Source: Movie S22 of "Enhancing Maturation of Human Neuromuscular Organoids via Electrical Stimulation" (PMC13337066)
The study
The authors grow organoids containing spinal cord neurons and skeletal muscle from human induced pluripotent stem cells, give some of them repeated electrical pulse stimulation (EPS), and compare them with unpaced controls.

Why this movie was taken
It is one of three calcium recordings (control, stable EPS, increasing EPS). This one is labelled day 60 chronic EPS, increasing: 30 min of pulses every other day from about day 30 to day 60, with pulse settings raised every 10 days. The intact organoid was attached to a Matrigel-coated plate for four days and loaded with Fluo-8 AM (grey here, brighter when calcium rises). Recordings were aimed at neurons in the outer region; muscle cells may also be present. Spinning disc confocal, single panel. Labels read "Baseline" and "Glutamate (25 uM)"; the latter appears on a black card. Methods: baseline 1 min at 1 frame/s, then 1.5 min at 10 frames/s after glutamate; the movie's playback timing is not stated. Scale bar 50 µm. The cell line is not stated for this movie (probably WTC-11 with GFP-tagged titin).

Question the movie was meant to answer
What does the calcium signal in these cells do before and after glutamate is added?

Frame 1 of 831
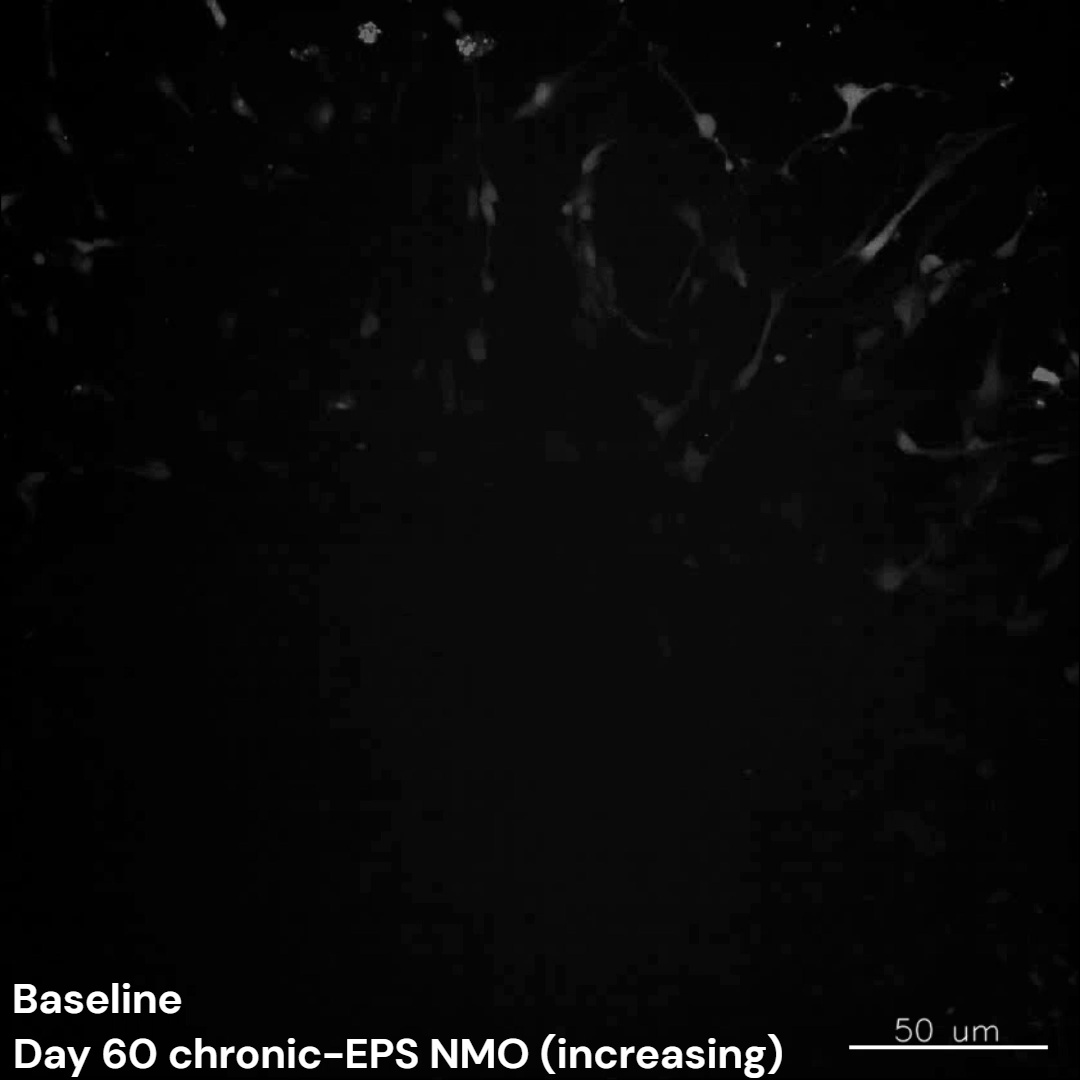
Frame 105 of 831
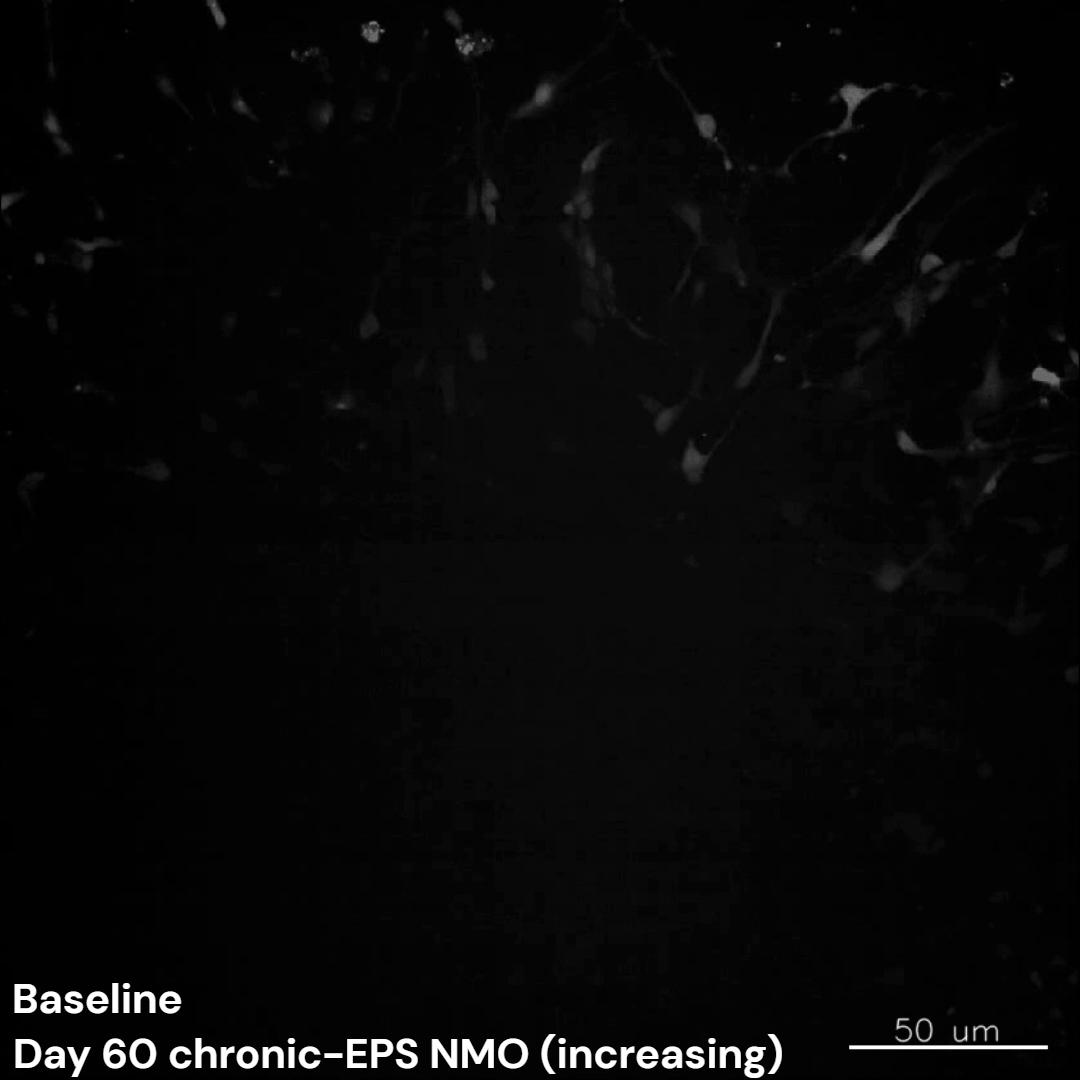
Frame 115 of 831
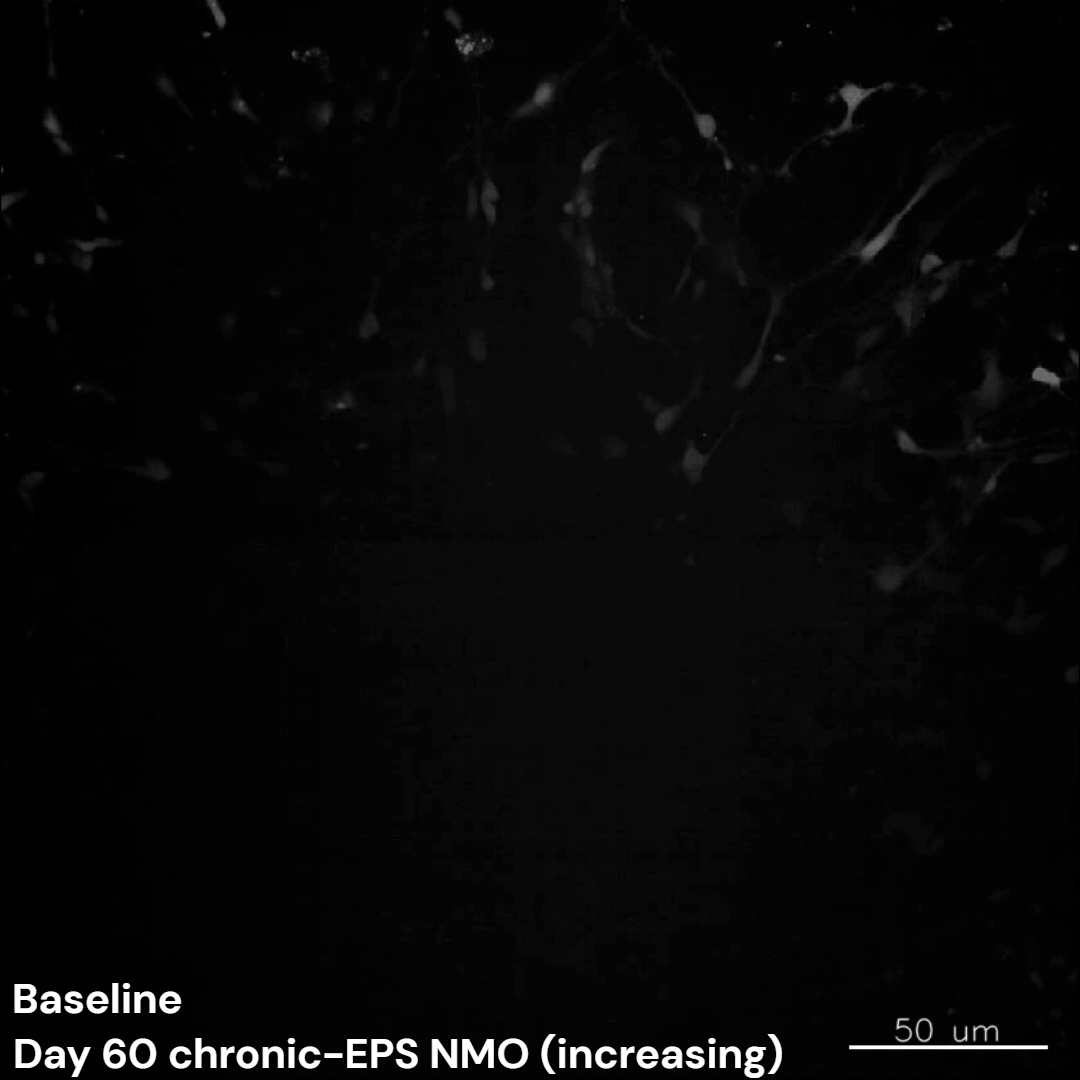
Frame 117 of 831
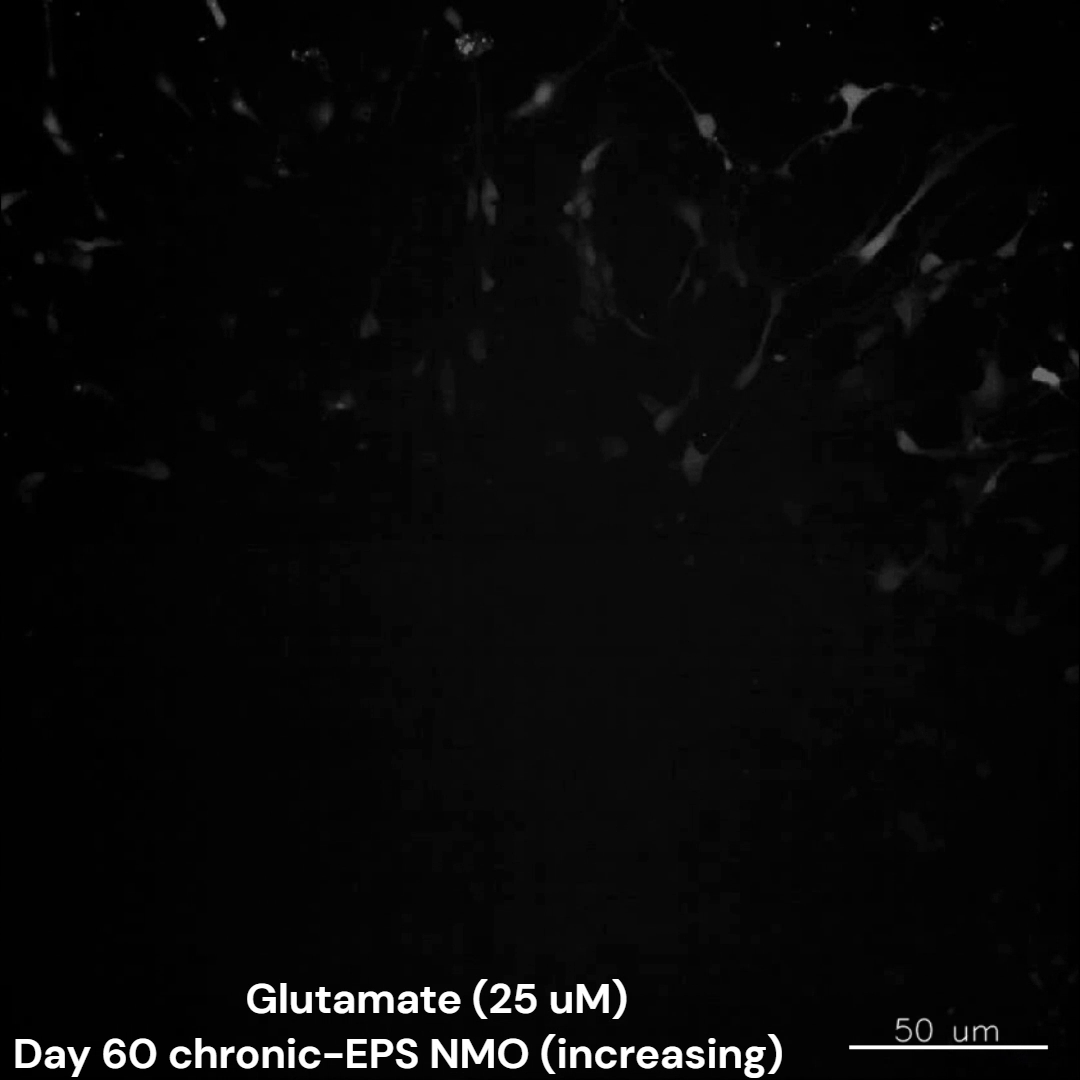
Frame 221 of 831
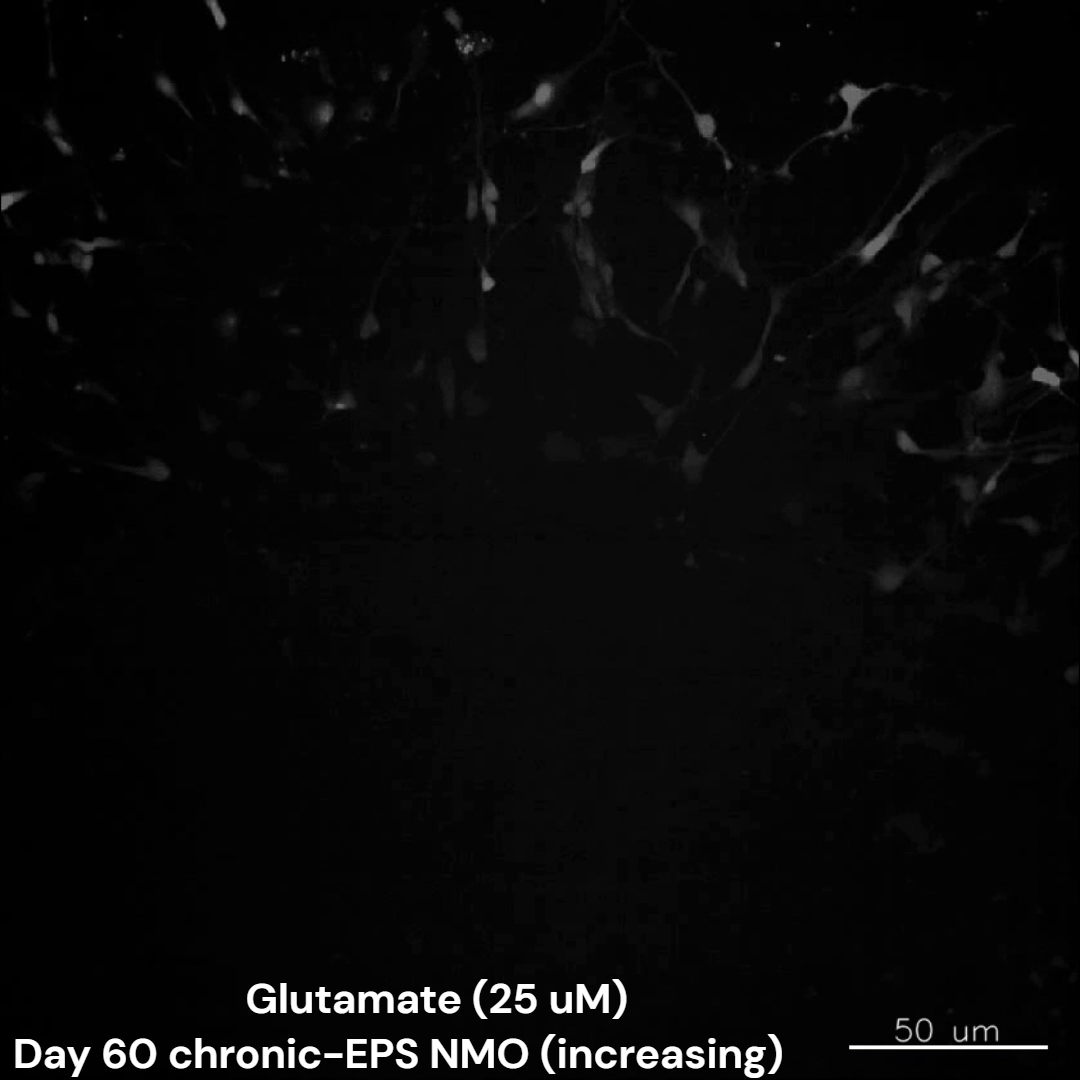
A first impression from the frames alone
A spontaneously pulsing cell appears to slow and weaken its rhythm after glutamate instead of joining the rise. Seen: about six pulses in roughly 105 baseline frames; after the label change, a brief early rise, then rises near frames 365, 610 (weaker) and about 750-770 (slight). The playback change alone may not explain this. If the stated 1 min and 1.5 min fill the two segments, baseline pulses are roughly 9 s apart and later ones roughly 20-30 s apart. Known: sustained depolarisation can inactivate sodium and calcium channels, and inhibitory input can lengthen burst intervals. Inference: glutamate may slow an intrinsic calcium oscillator through partial depolarisation block, inhibition recruited from neighbours, or slower store refilling. Natural run-down, focus drift or dye loss could do the same.

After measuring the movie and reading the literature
Pulsing cell's apparent slowing is mostly playback speed
A cell that flashes every few seconds before glutamate seems to flash about twelve times more slowly afterwards, but most of this probably comes from the recording switching from 1 to 10 pictures per second; a small real slowing cannot be ruled out.

The deciding test, raw timestamps, cannot be run here. What follows is an inference from the cells themselves.

The chosen cell does pulse. At about (662,420) it brightens every 12-24 frames before the label change, then at frames 157, 371, 599 and 769. The bump at 157 means it does not sit out the response. The frame positions are right; the question is what a frame is worth in seconds.

The first reader assumed the segments fill 60 and 90 s, making later frames 4.1 times shorter. The Methods give 1 frame/s before and 10 after; if each image is shown equally long, the factor is 10. The three calcium movies share one layout, with the label changing at frame 117.

Cells that pulse throughout can act as clocks. The cleanest are one in S21 (stable EPS), whose period goes from 9.8 to 103.7 frames, and one in the S20 control, whose pulse width stretches 10.8-fold. Because I picked those, I repeated the test on every detectable site at equal 1 Hz sampling. Of 39 sites with three or more baseline pulses, 8 still gave two late pulses. On the 10:1 clock, width is kept in 7 of 8 and interval in 5 of 8 (median ratio 1.14). On the 4.1:1 clock these fall to 3 and 2 of 8, and pulses must broaden 1.6-fold. The 10:1 clock is simpler, and on it the target goes from about 9 s to about 10 s.

Several results cut the other way. All 4 S22 cells are slightly slower even on the 10:1 clock (1.09-1.62), so a small real effect stays possible. Thirty-one of 39 sites show no late rhythm, through noise, dimming, run-down or glutamate. Width in the two main S22 cells stretches only about 7-fold. Dimming is inconclusive: one S22 object fits 10:1, but half of ten S21 objects lean toward 4.1:1. And the 10:1 clock shows only about 37 s of a stated 90 s.

The weakening is partly there. Absolute height falls, but median relative height does not fall in any of the 4 S22 cells, although the target's first and last later pulses are small (0.20, 0.21). Dye loss is the likely main cause.

Depolarisation block, inhibition and store refilling are untested, and not needed to explain most of what is seen. The paper's legend describes response size and kinetics, not rhythm; Figure S14 itself could not be opened. The use of this result is a caution: pulse rates in these three movies should not be compared across the label by eye.

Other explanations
1. Large real slowing by glutamate (block, inhibition, store refilling), segment filling 90 s. For: intervals then lengthen 2.4-fold (median of 8), and S21 object dimming leans this way. Against: pulses must also broaden 1.6-fold (median of 8), including in control and stable-EPS cells. About 0.12. The mechanism is untested.
2. Small real slowing in S22 on top of playback. For: 4 of 4 S22 cells at 1.09-1.62. Against: few pulses per cell, overlap with baseline scatter, no vehicle movie. About 0.25, can hold together with the playback explanation.
3. Run-down or glutamate silencing some cells. For: 31 of 39 baseline sites lack two late pulses. Against: weak baseline detections may be compression flicker, dimming hides later pulses, and the S20 cell was already silent before the label change. Cannot be separated without a no-addition movie.
4. Focus or stage drift. Against: S22 median drift under 0.3 px. Focus itself was not tested separately.
5. Compression. Refresh steps every 14.4 frames or so, close to this cell's baseline spacing, but its waveform is several frames wide and irregularly spaced.

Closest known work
PMC13337066 (source, opened): same recordings; gives the frame rates, reports peak and decay, not rhythm.
PMC9140167 (opened at passages): nearest outside paper. In newborn rat locus coeruleus slices, 25-50 uM glutamate depolarised neurons, made the network rhythm more irregular and sped spiking 3.7-fold; 100 uM reduced field amplitude. Same: glutamate at this dose on an ongoing rhythm. Differs: rat brainstem electrophysiology, faster not slower firing.
PMC3893197 (abstract in search only, not opened): slow spontaneous calcium oscillations in striatal cells depending on metabotropic glutamate receptors.
Searches returned no report of slowing by glutamate in neuromuscular organoids. Nothing is claimed as new.

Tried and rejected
Object motion as a clock: dominated by track jumps and cell flicker. Object dimming as a clock: looked supportive in three hand-picked debris objects, but an automatic set gave 0.43-4.59 in S21, so it is not used as support. Counting held images: even frames are not decoded. Original file metadata: not available. Smoothed full-rate detection was replaced by equal 1 Hz sampling, because smoothing can widen late pulses.

